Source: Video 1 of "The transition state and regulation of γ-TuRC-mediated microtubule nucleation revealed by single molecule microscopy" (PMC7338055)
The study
The authors purify γ-TuRC from Xenopus laevis egg extract, fix it to glass and watch, with purified tubulin and no cells, how microtubules start. They vary tubulin concentration and added proteins and compare the results with computer simulations.

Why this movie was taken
It is the basic demonstration of the assay. Biotinylated γ-TuRC carrying no fluorescent dye, so not itself visible, was attached to a functionalized coverslip. Then 14 µM bovine brain αβ-tubulin, about 5% of it Cy5-labelled (shown in gray), was added. Only tubulin fluorescence is seen. Imaging is by total internal reflection fluorescence (TIRF) microscopy, which shows mainly what lies close to the glass, at about 33.5 °C. There is a single panel. The printed clock gives seconds since the start of the reaction and runs from 40 to 352 s; the paper states 0.5–1 frame per second for these assays. Scale bar 10 µm.

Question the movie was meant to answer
When tubulin is added over surface-attached γ-TuRC, do microtubules appear, where and when, and how does each of their two ends behave over time?

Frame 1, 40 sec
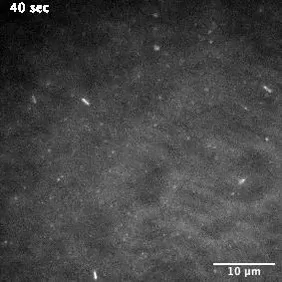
Microtubule nucleation is being rebuilt here from two purified parts. γ-TuRC is a ring-shaped complex whose γ-tubulins present a template resembling a microtubule's end; αβ-tubulin is the GTP-binding dimer that stacks into protofilaments and closes into a tube. Starting a tube unaided is slow because small tubulin assemblies tend to fall apart before they form enough lateral contacts, and the template is thought to lower that barrier. In other work, γ-TuRC caps the minus end, leaving the plus end to grow and shrink. With γ-TuRC held on the glass, the experiment can test whether new microtubules start at fixed points, at scattered times, and extend from one end only.

At 40 s assembly has barely begun. A handful of well-separated short filaments, about 1–1.5 µm long, already lie near the glass, so some tubulin has polymerized, while most is probably still soluble and contributes to the diffuse haze. The central region holds no clear filament, only faint specks that could be very short polymers, small tubulin clusters or noise. Because γ-TuRC is undyed, this frame cannot show whether it started these filaments or whether they formed spontaneously and landed, nor which end is which. Anchored origins and one-sided growth would favour γ-TuRC.

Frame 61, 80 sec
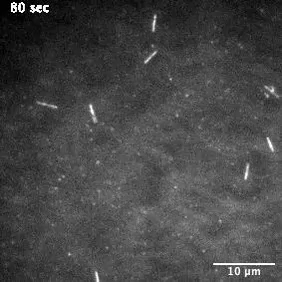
Microtubules are elongating from fixed points on the glass. At least three specks visible at 40 s have become filaments about 2.5 µm long; each still has one end at the original spot while the other has extended, so those specks were very short microtubules. Several filaments swing around the fixed end, and the one on the lower right briefly left the glass and returned to the same point. This fits a γ-TuRC on a flexible tether capping the minus end while GTP-tubulin adds at the free plus end, though nonspecific sticking at one end isn't excluded.

Free ends advance roughly 2.5-4 µm/min, with no clear shortening yet, so addition outpaces loss. The filaments are unequal in length and began at different times, as expected if each template must overcome a chance-limited barrier. A filament right of centre shows itself only at about 60 and 70 s, but both times from the same spot, pointing in different directions, with a faint speck left behind in between. It is therefore probably a tethered microtubule that tilts out of the TIRF layer, not one drifting past. One-ended, anchored growth now favours templating over landing for most filaments.

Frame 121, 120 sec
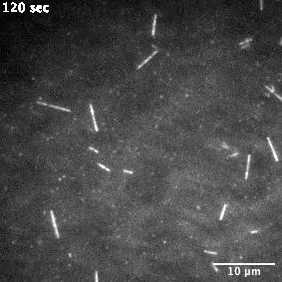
New microtubules keep starting while the existing ones lengthen, so nucleation and elongation run side by side and attached filaments roughly double. The speck below the left-centre filament became a 2.3 µm microtubule with one end still at the original spot, and a neighbour first seen around 93–100 s reached about 1.5 µm while swinging around its base. Such staggered starts fit γ-TuRCs each waiting for a chance assembly of enough tubulin.

Older filaments still extend from one end only, mostly at 2–3 µm/min (range about 1.3–3.4). None clearly shortens, which suggests that GTP-tubulin addition is keeping the plus ends protected.

A first sighting is not always a start. The filament right of centre reappears at 84–90 s, now about 2.8 µm long, from the same spot as at 60 s, then tilts away again; the gain in between, about 2 µm/min, shows that it kept growing on its tether while out of view. The lower-left filament is different: it appears at 99 s already about 3.6 µm long with no speck before it, slides about 1 µm along its length within a second, and only then pivots about one end. It was probably captured from solution, perhaps through a γ-TuRC on its minus end.

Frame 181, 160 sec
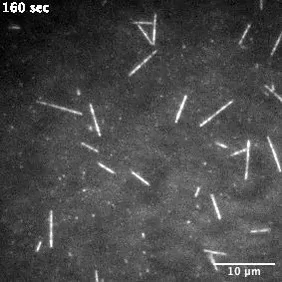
Microtubules keep starting while most older ones lengthen from the free end, at about 1.3-3.4 µm/min (mostly 2-3), much as before. The tubulin pool is therefore probably not yet depleted, and plus ends are presumably still GTP-capped: none visibly shortens. Individual ends can still stall: the left-centre microtubule adds only about 0.3 µm between about 112 and 144 s, then resumes at about 2.5 µm/min. The opposite ends stay put without visible gain or loss. The shortest central filament swings to almost the opposite direction about its base while growing from 1.4 to 3.7 µm, as expected of a flexibly tethered γ-TuRC cap.

The clearest local start is a speck in the lower centre, visible by about 136-140 s, which becomes a microtubule of about 1.5 µm with one end still at that spot.

Two central filaments instead appear at 124-126 s already about 4.6 and 3.3 µm long, far too long for a few seconds of growth. Both lie down from spots that had held specks for about a minute, and the longer is the microtubule glimpsed from its spot at 60 and 84-90 s. They were probably anchored and growing all along, tilted out of the TIRF layer. The triangle at the top is probably overlap, not branching.

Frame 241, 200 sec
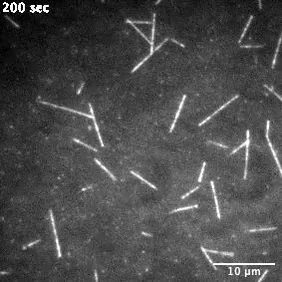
Microtubules keep nucleating and elongating without visible shortening, so GTP-tubulin addition still outpaces loss. Most measurable filaments grow at about 1.8-3 µm/min, giving no sign that the tubulin pool is running low, and most hold one end near its origin. The diagonal microtubule at the top does not: from about 167 s its base lets go, and by 200 s the whole filament has slid about 3 µm back along its own length before it holds again. Its labelled speckles move with it, so this is slippage of the attachment, not minus-end growth or plus-end loss.

The lower-centre group best shows the anchoring. One microtubule lies flat at 167 s, shrinks to a speck at its base by about 171 s, then from 181 s lies flat again from the same point, about 3.6-3.9 µm long by 187 s. Depolymerization and regrowth that fast is implausible; it probably tilted away from the glass and kept growing on a flexible γ-TuRC tether. A neighbouring speck likewise becomes 2 µm of microtubule within 7 s. A speck can thus be the base of a tilted microtubule, and first sighting can lag nucleation.

The 160 s filament beside them swings around its base and reaches about 3.3 µm. A filament appearing suddenly at the top starts from a speck present since about 152 s, so it probably swung into view; one at far right may have landed or swung down.

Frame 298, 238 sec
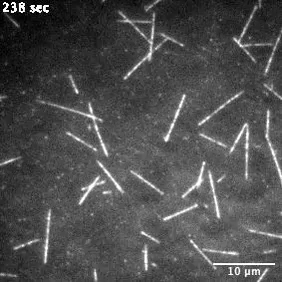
Microtubules still elongate from one free plus end while new ones come into view. Most filaments I can measure gain about 1.5-3.2 µm/min with no clear shortening, so tubulin supply still seems adequate and the GTP caps presumably hold; one right of centre nearly stalled to about 216 s, then resumed at about 2.7 µm/min. The two filaments forming the top triangle now extend past each other, as does the long left-hand one past its neighbour, which supports overlap rather than branching.

A speck at lower centre, present since 200 s, becomes a microtubule of about 4 µm within 2 s at 234-236 s, with one end at the same spot: too fast for growth, so it probably grew tilted away from the glass on a flexible γ-TuRC tether, then swung down. An upper-left filament likewise shrank to its base and returned pointing elsewhere, longer.

Attachment is not always firm. The upright microtubule of the right-hand V slides about 1.5 µm lengthwise toward its tip at about 226 s and is back by 232 s, its speckles moving with it. The 5 µm filament that appeared at left by 216-219 s shifts at both ends, so it probably landed from solution without firm end-anchoring. Near it, a speck seen from about 220 s becomes a 1.3 µm microtubule, a likely recent start.

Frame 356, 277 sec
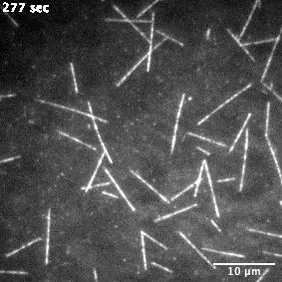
Nucleation and plus-end growth still run together. Most followed microtubules gain 1.3-3.3 µm/min, the longest now reaches about 12 µm, and none clearly shortens. Neither tubulin depletion nor loss of the GTP caps is evident, though the lower-left microtubule has almost stalled, adding only about 0.2 µm since 238 s, so individual plus ends can pause.

The clearest new start is right of centre. A speck visible from about 240 s shows about 0.8 µm of filament at 252 s, 1.3 at 257 s, 1.5 at 263 s and 2.2 now, always from the same spot but falling back to a speck in between, so a young microtubule is growing while it tilts in and out of the TIRF layer. The likely start from about 220 s has also doubled to 2.7 µm from its original end, supporting templating in place.

The 5 µm arrival keeps wandering at both ends while lengthening, strengthening the case for landing. A longer neighbour slides about 1.4 µm along its length at 241-244 s, then holds. The upright microtubule of the right-hand V slides about 1.5 µm back from its tip at 270-277 s with its speckles in step, which helps pull the V apart and shows that it was overlap. Attachments can therefore slip and re-form. A new lower-centre V forms where a growing tip reaches its neighbour's base.

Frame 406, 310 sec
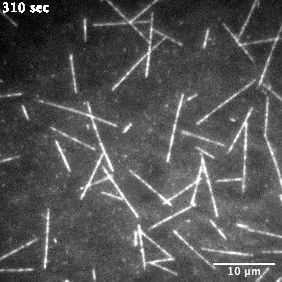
Microtubules keep nucleating and lengthening from one free end while the other stays near its origin. Most followed ones gain about 1.6-2.8 µm/min, the longest now reaches about 13 µm, and none visibly shortens, so there is still no sign of limiting tubulin or lost GTP caps. The stalled lower-left microtubule is growing again.

The clearest local start is a speck right of centre that elongates gradually from its own spot to 1.8 µm. The starts from about 220 and 240 s have reached about 3.7 and 3.2 µm from their original ends, so templated growth is sustained. A short upper-right microtubule doubles to about 3.2 µm while swinging, consistent with a flexible γ-TuRC tether.

Sudden arrivals are of two kinds. A 3.6 µm filament at lower centre lies down at about 280 s from a speck present since about 200 s, and one at upper left flashes up at 278 s, vanishes, and returns at 288 s longer and from the same point; both were probably tethered and swung into the TIRF layer. The lower-centre one makes a V with its neighbour, probably overlap. By contrast, a 5 µm left-hand filament, first seen at 305 s, shifts about 2 µm at both ends by 310 s, and a 2.3 µm one at lower centre from 308 s also has no fixed end, favouring landing.

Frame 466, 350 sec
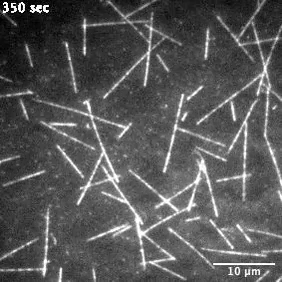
Nucleation and one-ended growth persist to the end of the reaction. Most followed microtubules add about 2-3.5 µm/min, the longest reaches about 15 µm, and none clearly shortens, so over roughly five minutes neither tubulin depletion nor GTP-cap loss becomes evident.

The start from about 240 s is now about 5.3 µm long from the same origin, while the one from about 220 s gained only 0.8 µm, so plus ends still vary individually. Right of centre, a speck seen from about 318 s becomes 1.4 µm of microtubule between one second and the next at 346-347 s, far too fast for growth, and another further right becomes over 2 µm at about 335 s. Each keeps one end at its spot, so both probably grew tilted on a tether and swung down.

Anchoring is not absolute: the upright microtubule on the right slides another 1.2 µm or so along its length at 335-339 s. Two filaments of about 5.5-7 µm appear at left and lower centre within seconds, too fast for growth, and may have landed. The left-hand filament first seen at 305 s and the short lower-centre one from 308 s keep wandering at both ends, strengthening the landing interpretation; a 4 µm left-hand filament that appeared at 340 s behaves the same way.

Overall, anchored, staggered, one-ended growth fits γ-TuRC templating and minus-end capping, though these frames alone cannot exclude some spontaneous nucleation.

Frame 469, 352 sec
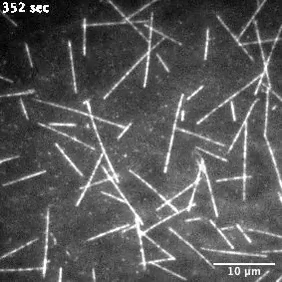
In these last two seconds thermal motion, not assembly, dominates. At 2-3 µm/min a plus end would gain only about 0.1 µm, too little to measure here, and no microtubule visibly shortens.

The short microtubule right of centre pivots by roughly 25-30° while its lower end holds its spot, and a longer upper-left one swings its upper end about 0.5 µm around a steady lower end. This fits minus ends held by γ-TuRC on a flexible tether, though γ-TuRC itself remains unseen. By contrast, a faint short filament in the lower centre slides about 1.5 µm along its length, both visible ends moving together, until it meets its neighbours. Growth cannot do that, and with no motor proteins added it is probably diffusing, held by neither end.

So two populations remain at the end: a majority anchored at one end, probably templated, and a few loosely held microtubules that probably started in solution or detached.

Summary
Γ-TuRC on the glass is thought to template microtubules: its γ-tubulin ring helps tubulin past the unfavourable first steps of assembly, then caps the minus end while GTP-tubulin adds at the plus end. At 40 s about five short filaments were present. By rough count there were 20 at 120 s, 45 at 238 s and over 60 at 352 s, including some that probably landed. This fairly steady rise suggests a large supply of potential sites that start by chance, not one synchronized burst; with human γ-TuRC the number also rises linearly [PMC7280788].

Most followed microtubules kept one end near its origin and extended the other at about 2-3 µm/min, with pauses. The longest grew from about 5.7 µm at 120 s to about 15 µm at 352 s. None clearly shortened, so tubulin probably stayed plentiful and GTP caps held. Many swung about their base or disappeared and returned from the same speck, longer, as expected of a flexible tether that lets them tilt out of the TIRF layer.

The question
Yes, microtubules appear, at scattered places and staggered times throughout. One end usually stays anchored without visible gain or loss; the other grows persistently. Labelled speckles hold a constant distance from the anchored end while the tip moves away, so growth is at one end. Follow the long left-hand microtubule at 120, 238, 310 and 352 s, and the young one right of centre at 240-277 s. First sighting is not always nucleation, since many filaments swing into view and a few land.

This movie alone only partly answers whether γ-TuRC is responsible, because γ-TuRC is undyed and polarity unmarked. The study's companion movies help: without γ-TuRC, 14 µM tubulin shows no microtubule until about 165 s and only about ten at 352 s in a field over three times larger, roughly 20-fold fewer per area. With dye-labelled γ-TuRC (at 10.5 µM tubulin), the microtubules I followed keep a γ-TuRC spot at the end that does not grow. Together these strongly favour templating and capping for most filaments.

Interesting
1. At the far right, two microtubules meet at an angle at one lasting point, extending in opposite directions (194-352 s). The second came into view within about 3 s, already about 2 µm long, so it is not minus-end growth of the first. They could come from clustered γ-TuRCs, or one may have landed beside the other; confidence is low. Counting labelled γ-TuRCs at the junction by photobleaching would discriminate.

2. Plus ends pause and resume individually. The left-centre one nearly stalled at about 112-144 s, one right of centre at 184-216 s, and the lower-left one at 232-272 s, each then regaining about 2-3 µm/min. The pauses are fairly certain, their cause is not. Elsewhere, large growth fluctuations depend on GTP hydrolysis and were explained by GDP-tubulin transiently exposed at the tip [PMC9064298]; lattice defects or contact with the glass could also contribute. Repeating the assay with the slowly hydrolysed analogue GMPCPP would test this.

3. Anchoring is not absolute. A few microtubules wander at both ends (the left-hand one from 305 s), and some that had been anchored slide 1-3 µm along their length with their speckles, then hold again (top diagonal at 167-200 s, right-hand upright at 270-277 s). The wanderers probably landed: in other work, microtubules formed in solution appear already elongated and often diffuse along the glass [PMC7280788]. The sliders may have left their γ-TuRC, or carried it off the glass. Labelled γ-TuRC would show which.

